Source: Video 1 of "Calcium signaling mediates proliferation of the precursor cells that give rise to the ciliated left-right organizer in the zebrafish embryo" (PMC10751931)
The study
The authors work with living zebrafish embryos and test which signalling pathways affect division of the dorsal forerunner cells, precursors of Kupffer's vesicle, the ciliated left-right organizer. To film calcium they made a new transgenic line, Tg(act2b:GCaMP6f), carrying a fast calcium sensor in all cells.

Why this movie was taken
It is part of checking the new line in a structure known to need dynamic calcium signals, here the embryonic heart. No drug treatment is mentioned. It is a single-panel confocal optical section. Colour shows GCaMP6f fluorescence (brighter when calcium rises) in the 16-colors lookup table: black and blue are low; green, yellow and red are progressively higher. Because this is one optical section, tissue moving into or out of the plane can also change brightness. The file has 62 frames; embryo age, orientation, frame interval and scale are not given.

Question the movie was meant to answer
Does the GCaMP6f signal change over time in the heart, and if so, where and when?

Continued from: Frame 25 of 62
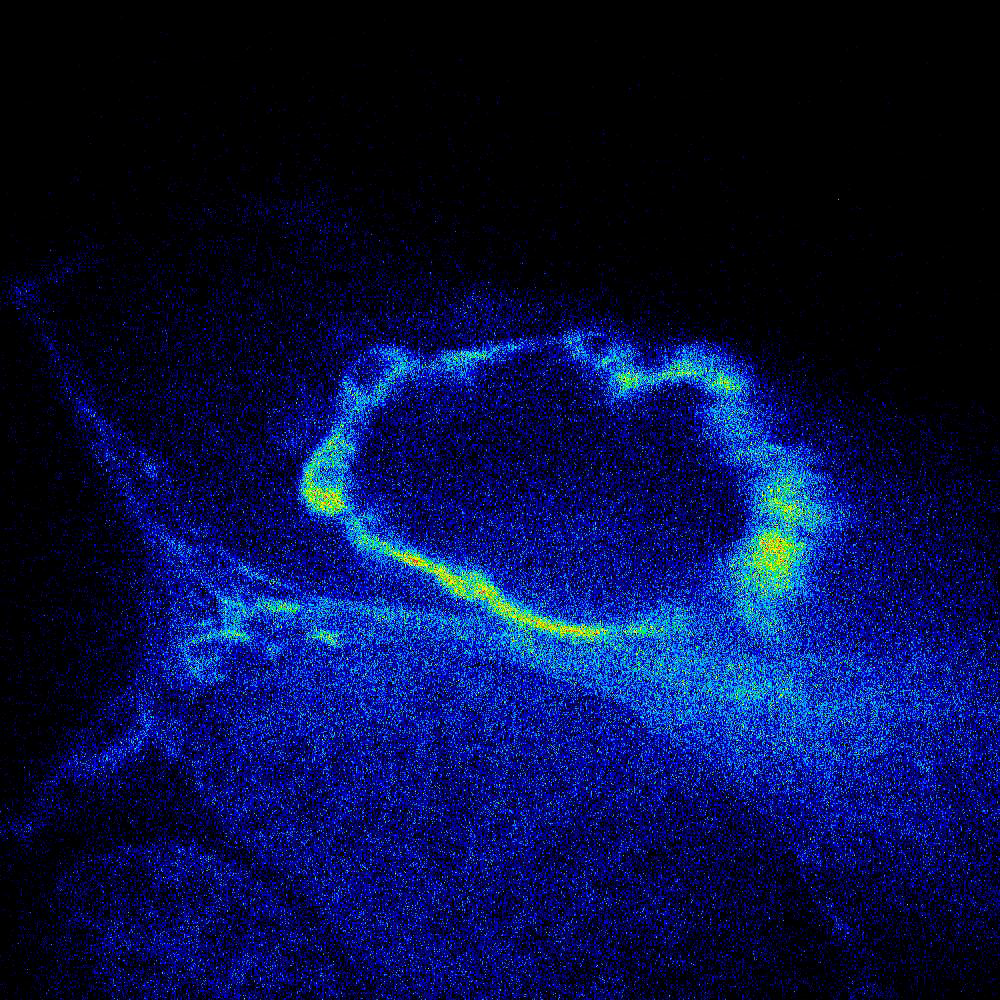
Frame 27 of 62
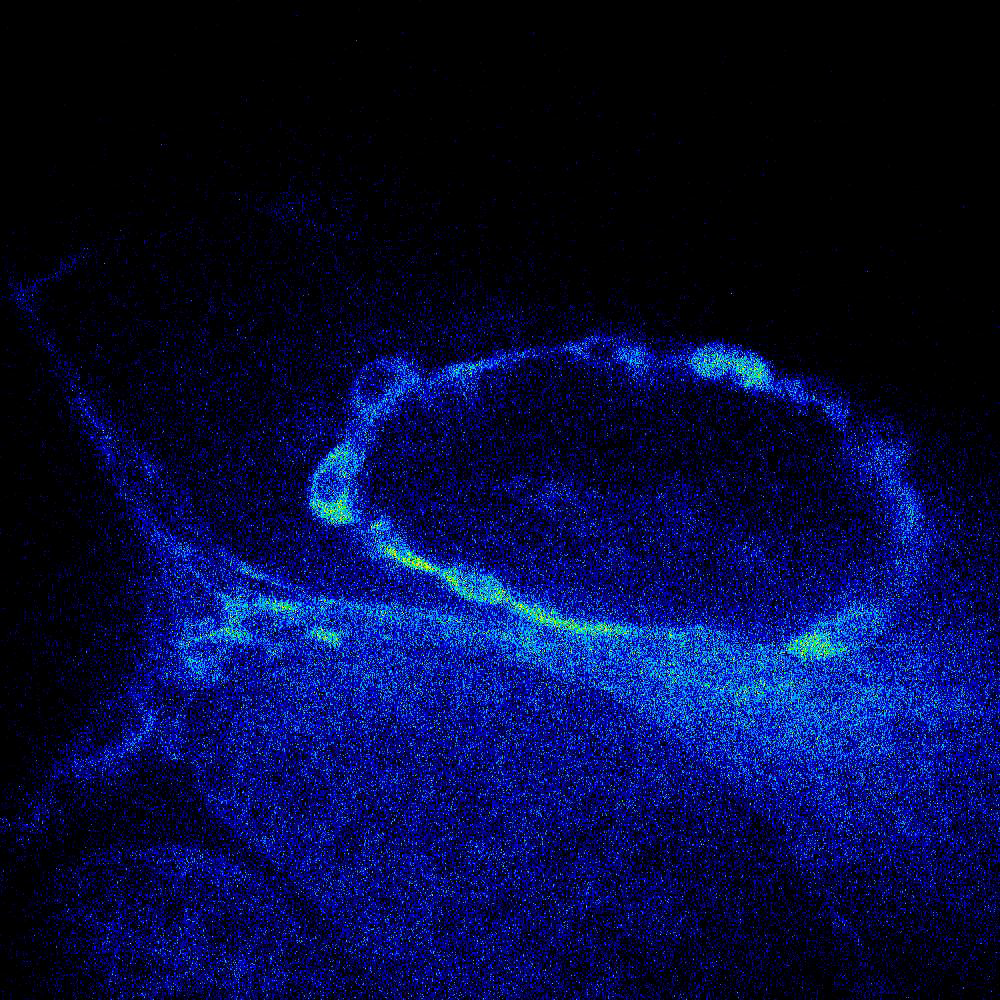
The chamber is refilling as calcium falls around its wall, repeating the relaxation of about twelve or thirteen frames earlier. At the far end, GCaMP6f drops most in the first step, whereas the wall moves outward farther in the second. The puckered outer wall flattens, resolving a pair of cells that then dim almost in place. As SERCA and the exchanger remove calcium, cross-bridges probably detach, letting incoming blood stretch the wall.

The near-end cells give cleaner evidence now: they stay recognisable and fade around dark centres, probably nuclei that exclude the sensor. Neighbouring non-cardiac cells hold their signal, so bleaching does not explain this. The far wall is blurred and thinning, which exaggerates its loss, while the wall beside the deeper tissue dims but remains among the brightest parts, as in the previous relaxation.

Faint patches show in the lumen, in the same places as in the earlier relaxations. Passing blood cells would not return to one spot each beat, so these are probably wall or lining cells just outside the plane, and they do not show flow.

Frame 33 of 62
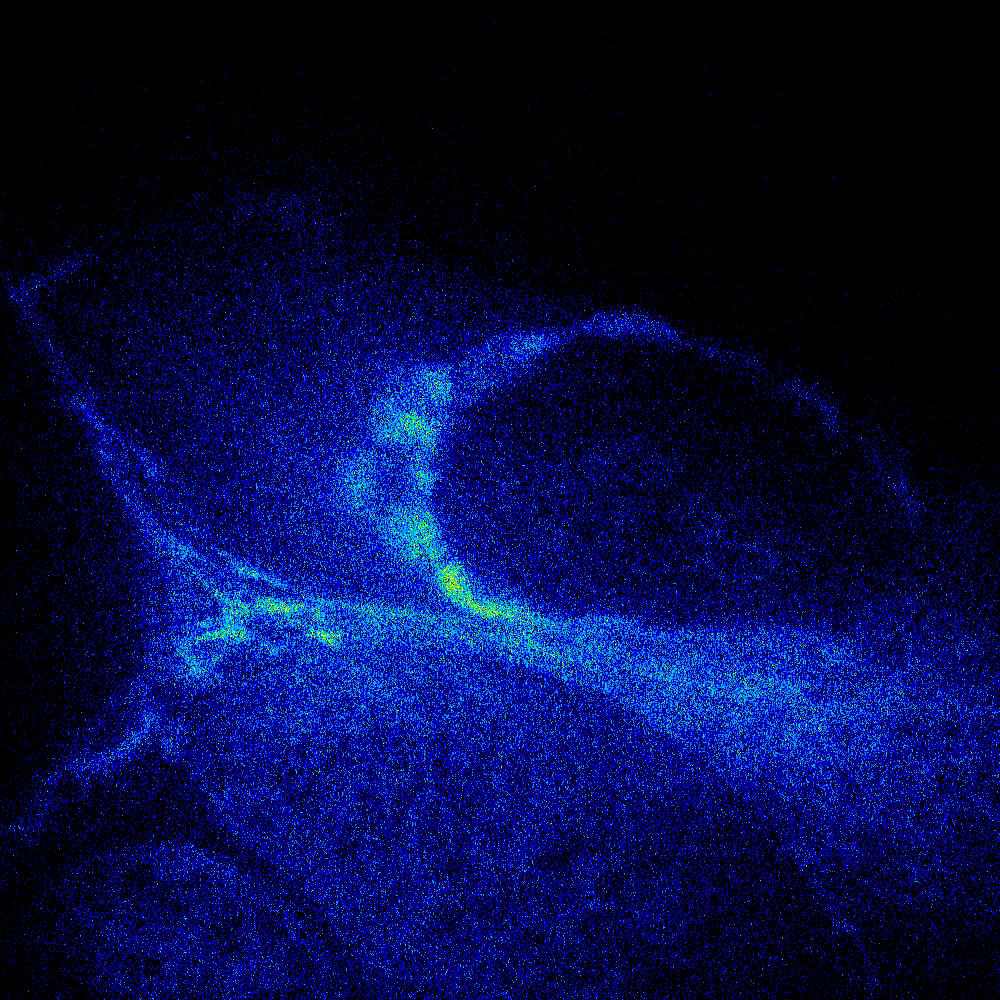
The chamber finishes relaxing, then starts a third beat at the same near end, again 11 to 12 frames after the last. That regularity points to pacemaker-driven rhythm rather than sporadic calcium release. Over the first three steps, the bulging near-end cells fade almost in place around their dark centres while the lumen changes little, so calcium is probably still being cleared after most filling is over.

Their outlines then merge into a smooth wall, as before each earlier contraction, and only afterwards does GCaMP6f rise there: faintly at first, then steeply in one step as the wall moves inward and rounded cells appear. Most of the haze outside grows before that steep step, again ahead of the wall. I would guess that an upstream chamber contracts just before, shifting or stretching this wall; that would make this the ventricle, but no second chamber is resolved.

The far wall stays dim and open, so activation has not visibly reached it. Different cells now lie in the plane, which inflates the near-end gain. Neighbouring non-cardiac cells gain about a quarter from the haze, so they cannot serve as a flat baseline here; the wall's rise beside the deeper tissue is far larger, which supports real calcium entry.

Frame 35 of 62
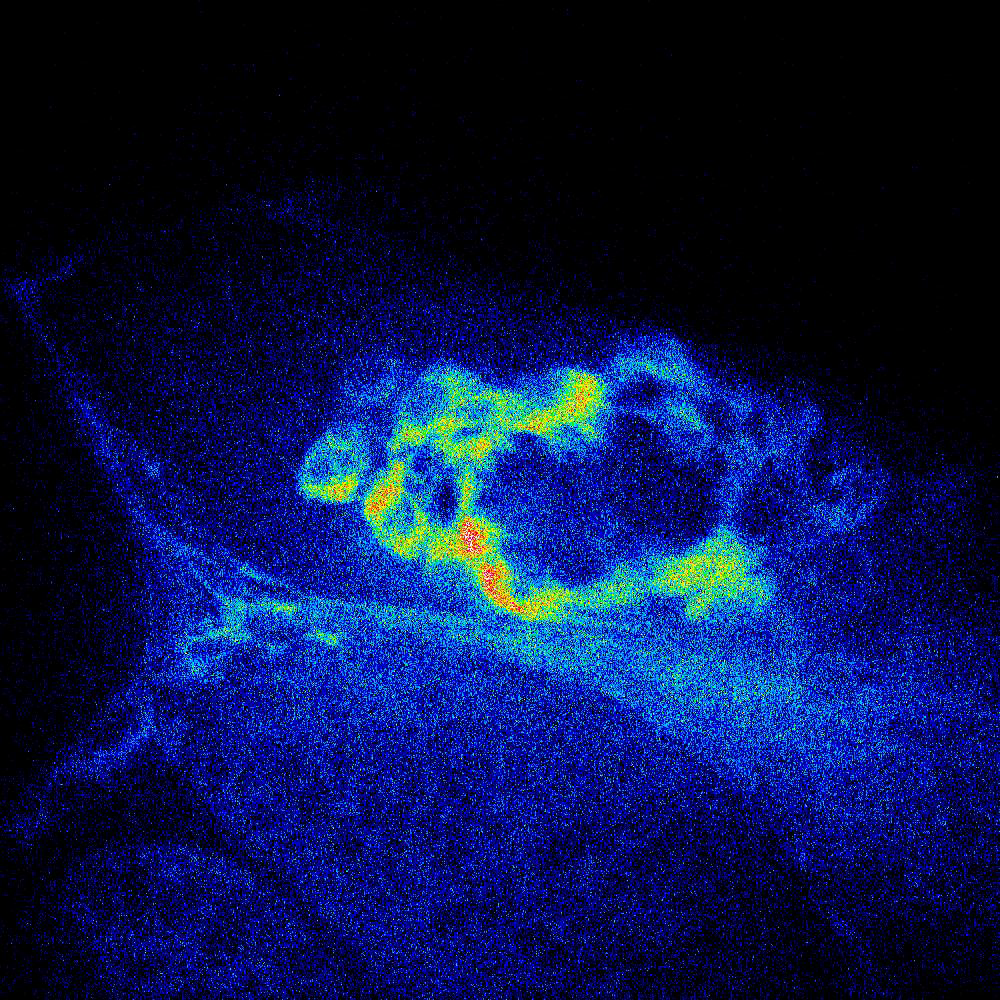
The third beat sweeps along most of the chamber, and contraction follows. GCaMP6f first surges in the near-end row of rounded cells, highest next to the deeper tissue, while the far end stays dim and open. One step later the high signal extends along the wall beside the deeper tissue almost to the far end, but only partway along the outer wall, and the lumen shortens sharply. This matches the stage seen twelve frames earlier, so the path of activation repeats as well as its timing.

The lag in the outer wall is not just lost focus: its cells are now resolved around dark centres, probably nuclei, yet remain dim. Current may reach them later, although lower reporter level could contribute. They already pucker, probably because active neighbours pull them or the sensor lags behind contraction.

Extra cells outside the near end enter the plane again, so brightness there partly reflects motion. The haze is already fading, and the non-cardiac cells beside the heart dim slightly with it, so the wall's rise is cardiac rather than spilled glow.

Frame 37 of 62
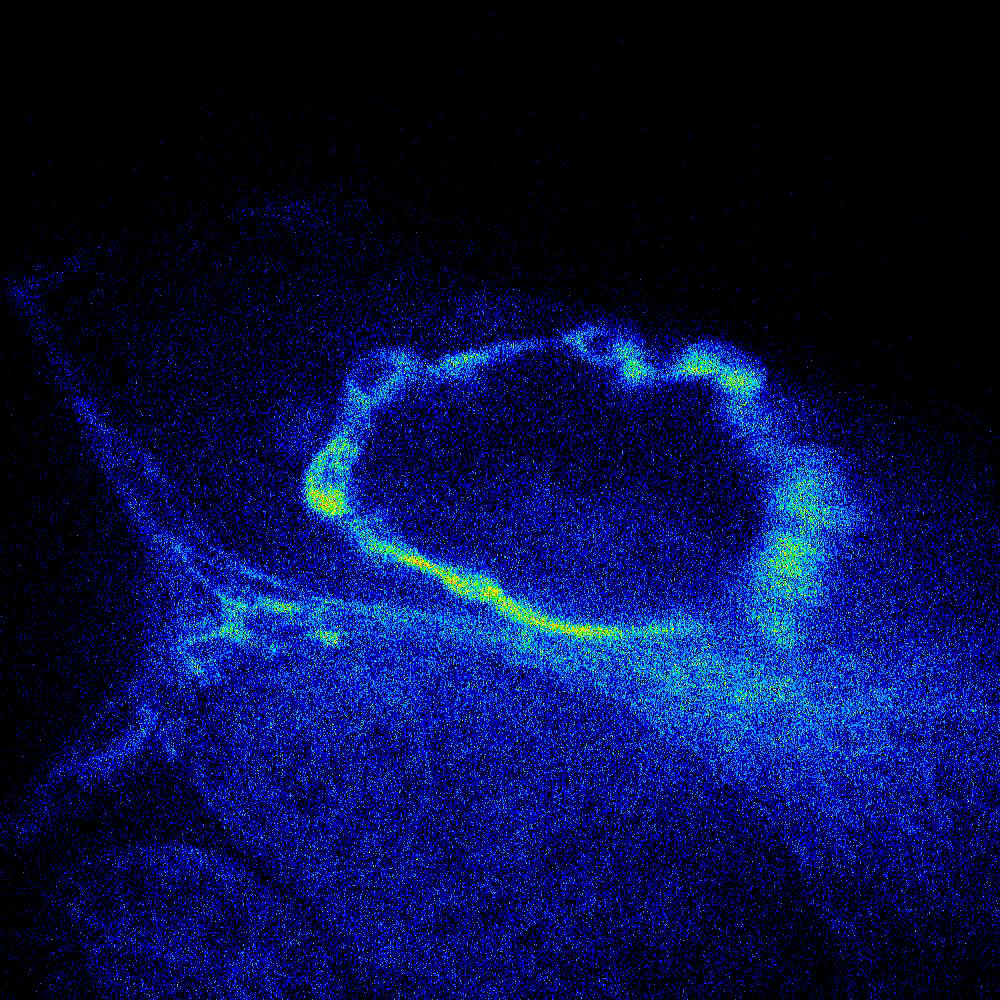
The third wave reaches the far wall, then the chamber turns to relaxation while calcium falls. In the first step, the far and outer-wall cells that were dim at frame 35 brighten and pack into a thick band, with the strongest GCaMP6f at the corner nearest the deeper tissue. They clearly carry enough sensor to report a rise, so low reporter level becomes a weaker explanation for their lag, and later activation, probably through gap junctions, a stronger one.

In the second step GCaMP6f drops around most of the ring, the far end moves outward and the outer wall thins. SERCA and the exchanger are probably clearing calcium, letting cross-bridges detach.

At the near end, the infolded bright cells vanish within one step, while the loop outside them stays nearly in place and becomes the end wall, as at frame 25. The fold may have opened or left the plane, so its loss is not a calcium measurement. Steady non-cardiac signal argues against bleaching.

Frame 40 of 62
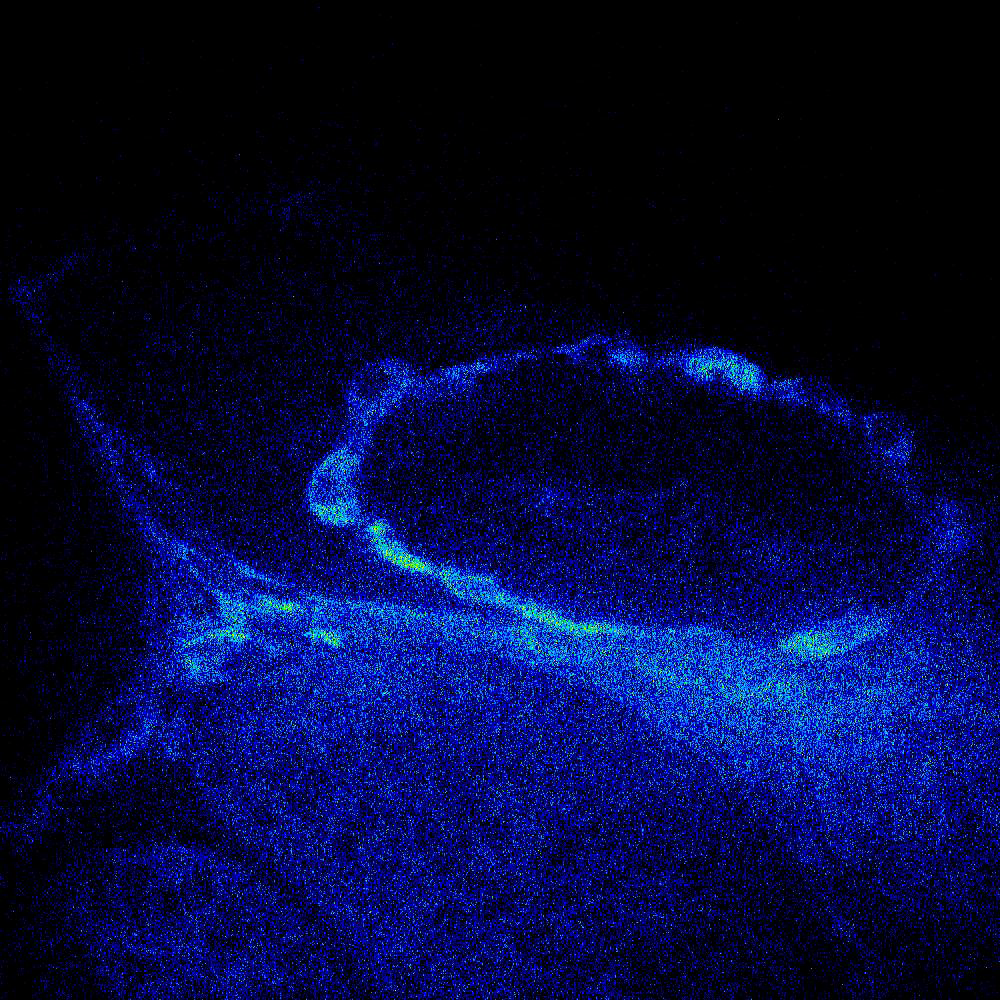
The chamber passes through its third refilling, and the order of events from the earlier beats largely holds. The far end moves outward strongly over the first two steps and less in the last, while GCaMP6f in its wall drops most in the first. Myofibrils there are probably letting go as SERCA and the exchanger remove calcium, so incoming blood can stretch the wall.

The fall is not simply defocus. By the end, a cell near the far end is resolved as an outline around a dark centre, yet is dim. The bulging near-end cells fade almost in place, and the non-cardiac cells beside the heart hold their signal.

The fall is uneven: a pair of outer-wall cells barely dims in the first step and stays brighter than its neighbours, as does a patch at the corner beside the deeper tissue. Slower clearance is possible, but greater thickness or more reporter would also fit, and the corner patch changes shape as the wall unfolds.

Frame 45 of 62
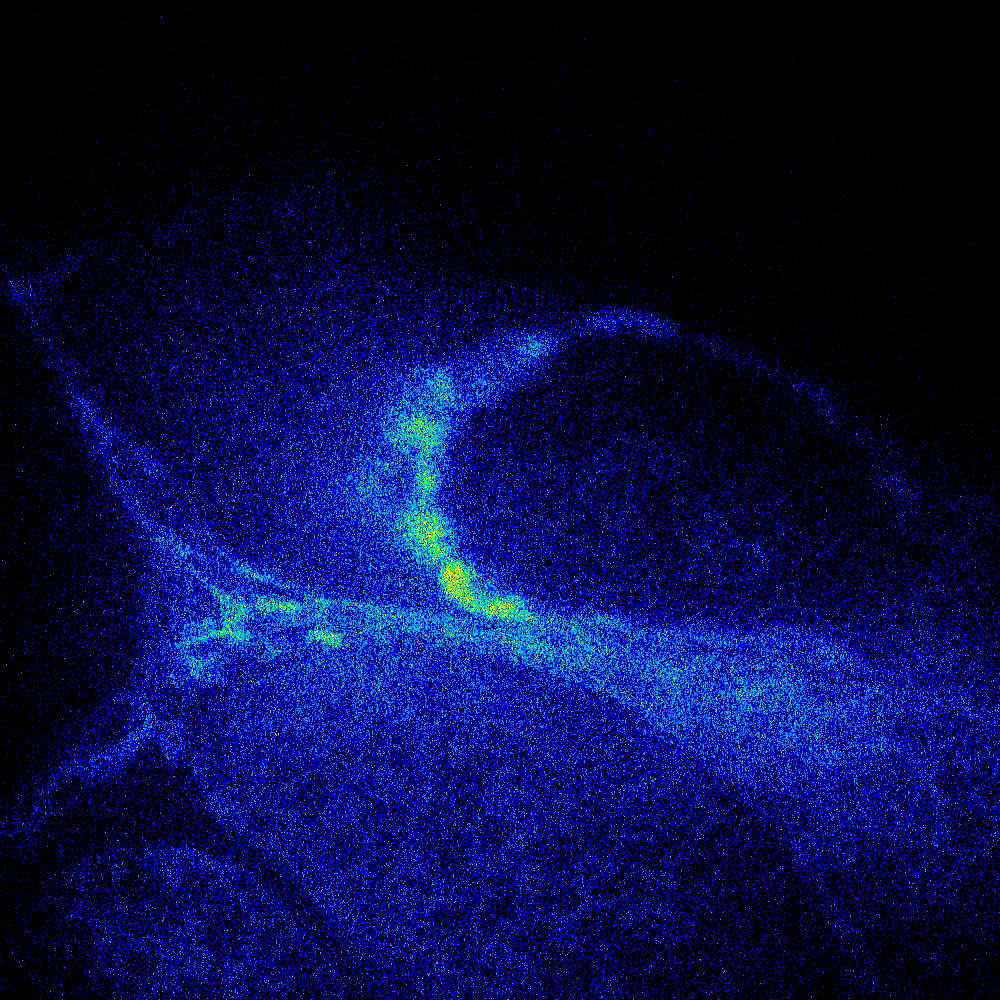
The chamber finishes clearing calcium and starts a fourth beat at the near end, again about twelve frames after the last, so the pacemaker rhythm holds. The outer-wall pair that lagged at frame 40 now dims nearly in place, as does the patch beside the deeper tissue. More reporter alone would not explain the pair's late fall; slower clearance or later activation is possible.

The near-end cells then blur into a smooth wall, which brightens modestly beside the deeper tissue before GCaMP6f climbs steeply in the last step. There the wall thickens and moves inward, probably as calcium entry drives cross-bridge cycling. Different cells in the plane inflate this gain. The haze outside almost doubles before the steep step and hardly changes during it, although it brightens the neighbouring non-cardiac cells by about a quarter overall; spilled glow therefore cannot account for the wall's climb.

The outer wall, still dim, bows slightly outward, starting before the steep rise and together with the haze. Blood from an upstream chamber, then from the contracting near end, may be stretching this inactive muscle, although a tilt of the heart could look similar.

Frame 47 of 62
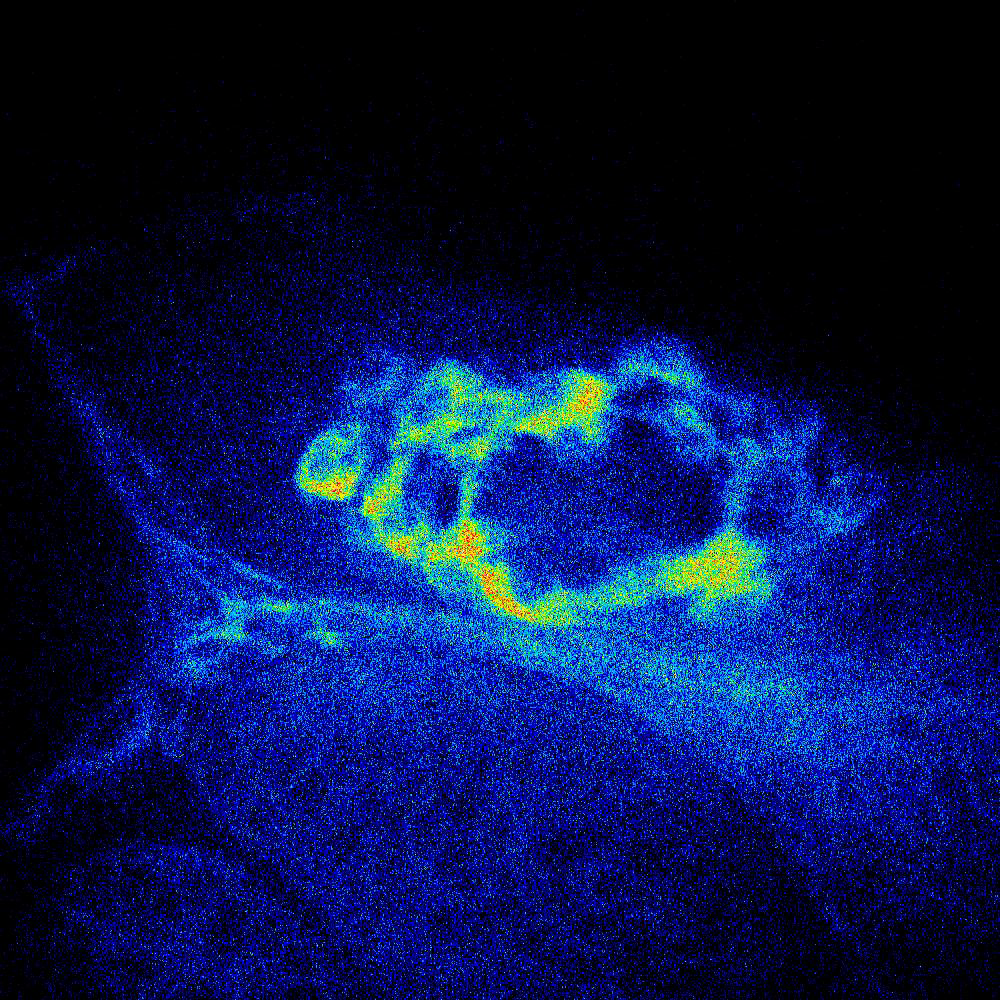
The fourth beat spreads along the chamber unevenly, faster on the side beside the deeper tissue. GCaMP6f first surges in the rounded near-end cells, highest nearest the deeper tissue, while the far end stays open. One step later the signal fills the wall beside the deeper tissue almost to the far corner. Along the outer wall, the bright region still ends at what looks like the same cell cluster, beside cells that have puckered but remain dim although well resolved.

Current probably crosses gap junctions sooner on the deeper side, though strong plane changes prevent measuring speed. Most of the lumen's shortening comes in this second step, after the near-end surge, as expected if calcium entry precedes cross-bridge force. The dim outer cells may be pulled inward by active neighbours.

Near-end cells drop from their peak as the extra loop outside them enters the plane, so that fall is not clean clearance. The haze fades throughout, and non-cardiac cells beside the heart dim slightly with it, so neither explains the wave.

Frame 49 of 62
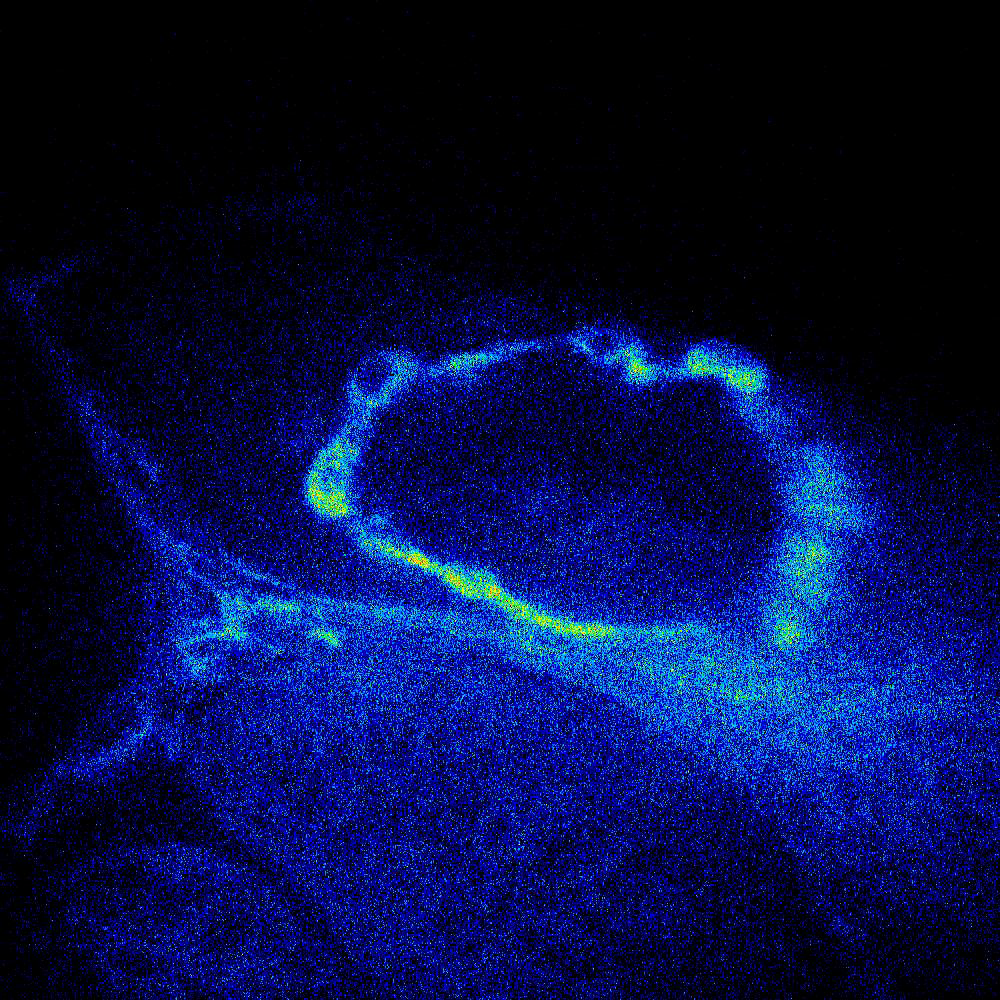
The fourth wave reaches the far wall while the earlier-activated near side is already recovering, so one chamber briefly holds two phases of the cycle. In the first step, the outer-wall and far-wall cells that had puckered while dim now brighten, strongest at the far corner. Meanwhile, the wall beside the deeper tissue thins, and its stretch just before that corner fades. In the second step the far and outer walls dim, the outer wall thins, and the far end moves clearly outward, probably as SERCA and the exchanger lower calcium and cross-bridges let go.

The near-end fold vanishes again, so its loss measures nothing cleanly. The rounded loop outside it is better evidence: it dims gradually, almost in place, as it becomes the end wall.

The fold is gone in the first step, as it was twelve frames ago, whereas in the first two beats a strand of it still remained at this stage (frames 12 and 24). The beat therefore lasts slightly under twelve frames, which fits a steady pacemaker sampled at a slowly shifting phase. Non-cardiac cells change little, which argues against bleaching.

